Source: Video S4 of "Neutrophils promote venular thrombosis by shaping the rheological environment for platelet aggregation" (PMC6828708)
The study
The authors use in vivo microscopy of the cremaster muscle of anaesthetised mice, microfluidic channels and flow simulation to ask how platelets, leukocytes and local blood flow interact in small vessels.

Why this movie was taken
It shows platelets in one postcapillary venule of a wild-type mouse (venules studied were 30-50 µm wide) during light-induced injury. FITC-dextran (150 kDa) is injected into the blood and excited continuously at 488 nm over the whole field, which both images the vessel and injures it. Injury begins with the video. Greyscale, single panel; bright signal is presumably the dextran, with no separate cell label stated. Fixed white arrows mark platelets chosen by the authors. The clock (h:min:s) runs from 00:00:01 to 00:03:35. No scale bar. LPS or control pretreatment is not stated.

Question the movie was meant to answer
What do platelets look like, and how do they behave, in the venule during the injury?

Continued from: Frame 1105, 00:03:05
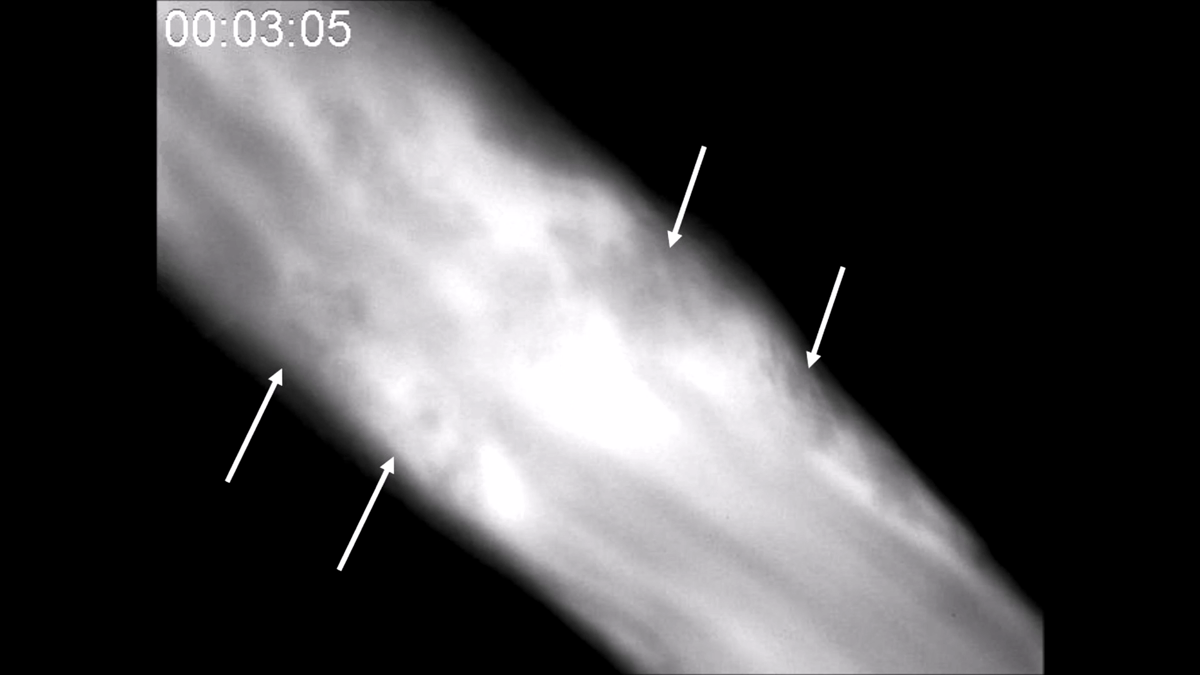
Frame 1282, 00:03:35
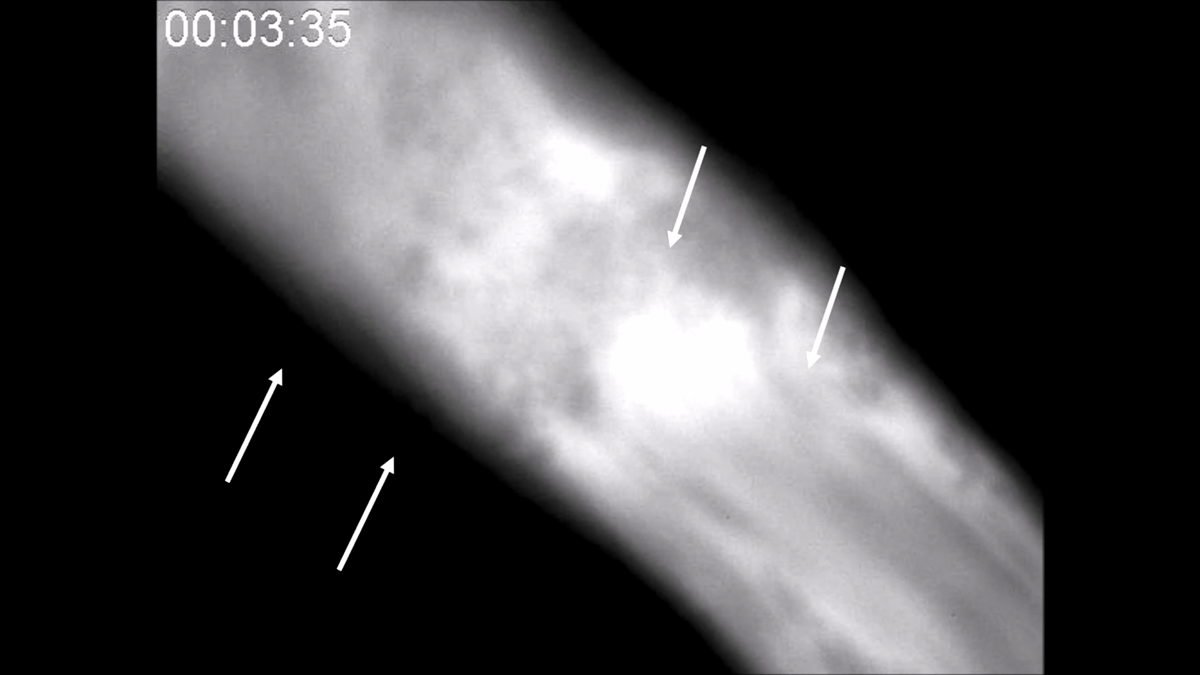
At three and a half minutes, cells remain attached over much of the venule wall, probably as loose platelet aggregates with some leukocytes, and blood still passes them. The rounded, ring-like body beside the downstream opposite-wall arrow reappeared in nearly the same place at 212-213 seconds. This strengthens my case for a held cell, though a leukocyte remains only a guess. Plasma collected just beyond that group at 213 seconds and faded a second later, so this wake is intermittent.

A few cells also came and went. Near the second upper-wall arrow a distinct body showed at 203 and 204 seconds, and at 205 a round body about a tenth of the venule's width stood out in the mid-lumen pool, then was gone at 206. It is too large for one platelet and could be a leukocyte or a small cluster. One sample a second cannot tell a single rolling cell from separate passing cells.

At 215 seconds the vessel was carried sideways by about a fifth of its width, on the same regular beat as before. Another depth then came into focus, showing a mottled cell mass across much of the lumen with a large plasma pool on its downstream side. Both were already visible in similar form at 28 seconds, and the cells at six, so this view points to persistence, not new recruitment. Red-cell streaks continue downstream, and the injury has produced no visible occlusion by the movie's end.

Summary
This venule carries red cells and plasma past an endothelium that light-excited dextran is meant to injure, probably through reactive oxygen species. Dark cell patches were present at 1 second, and platelet-sized bodies kept their wall positions over the next seconds while red-cell streaks changed around them. A broader cell mass at another depth was already visible at 6 seconds. Some attachment therefore probably preceded the injury.

These cells stayed. The wall groups reappeared clearly at 12, 25, 40, 65-66, 107 and 133 seconds. The mass at the other depth kept its arrangement at 20-23 and 45-62 seconds and was still recognisable at 215. The upper-wall group reached a quarter to a third of the way into the lumen at 40 seconds and no farther later, so I see no steady growth, although changing focus makes this a crude test. Plasma gathered just beyond the cells, probably because they divert red cells, and these pools swelled and shrank within seconds. Blood still flowed, without visible occlusion. The tissue outside the vessel is displayed as black, so dextran leakage cannot be judged.

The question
Partly answered. According to the authors' caption, the arrows mark discoid platelets, the shape of platelets that have not fully activated. At the best focus the arrowed stretches hold small bodies, about a twentieth of the vessel's width or roughly 2 µm, lying singly, in rows and in loose clusters that exclude dextran. They mostly hold their places while blood streams past, which fits adhesion. A few bodies are elongated, as discs seen edge-on would be, but the clearest one is long for a single mouse platelet. Disc shape is therefore compatible with the movie, not proved by it.

I saw no individual platelet arrive, activate or detach, and no occlusive thrombus form. A round body larger than a platelet appeared in the lumen for one second at 205 and may be a passing leukocyte. Without a cell label or scale bar, identity rests on size and the arrows. Flow direction is inferred from the plasma wakes, not measured. Video S1 is a different vessel with different arrows, which makes a mix-up unlikely, but unstated LPS treatment leaves the response to light uncertain.

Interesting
First, plasma pools recur beyond attached cells. In other work, slow flow behind an obstruction lets discoid platelets bind loosely and build aggregates with little activation (PMC6763557). Shelter here could do the same, but that is a guess. I am fairly confident of the pools. High-speed tracking of red cells and platelets around them could test it.

Second, the vessel shifts follow a regular beat of about 4.35 seconds throughout. At one frame a second this may be a faster breathing rhythm, for example near 106 per minute, sampled too slowly. The regularity is firm; its cause needs faster imaging with a respiration trace. The slow displacement between about 50 and 100 seconds is separate, probably tissue drift.

Third, each large shift brings another depth into focus, so the movie samples two levels of the vessel. Compared at that level, the cell mass looks much the same early and late, and the large pool of 215 seconds was already present at 28. Adhesion without much growth in over three minutes is therefore the best reading. Platelet and leukocyte labels, breathing-gated optical sections, imaging before injury and no-light controls would test it.

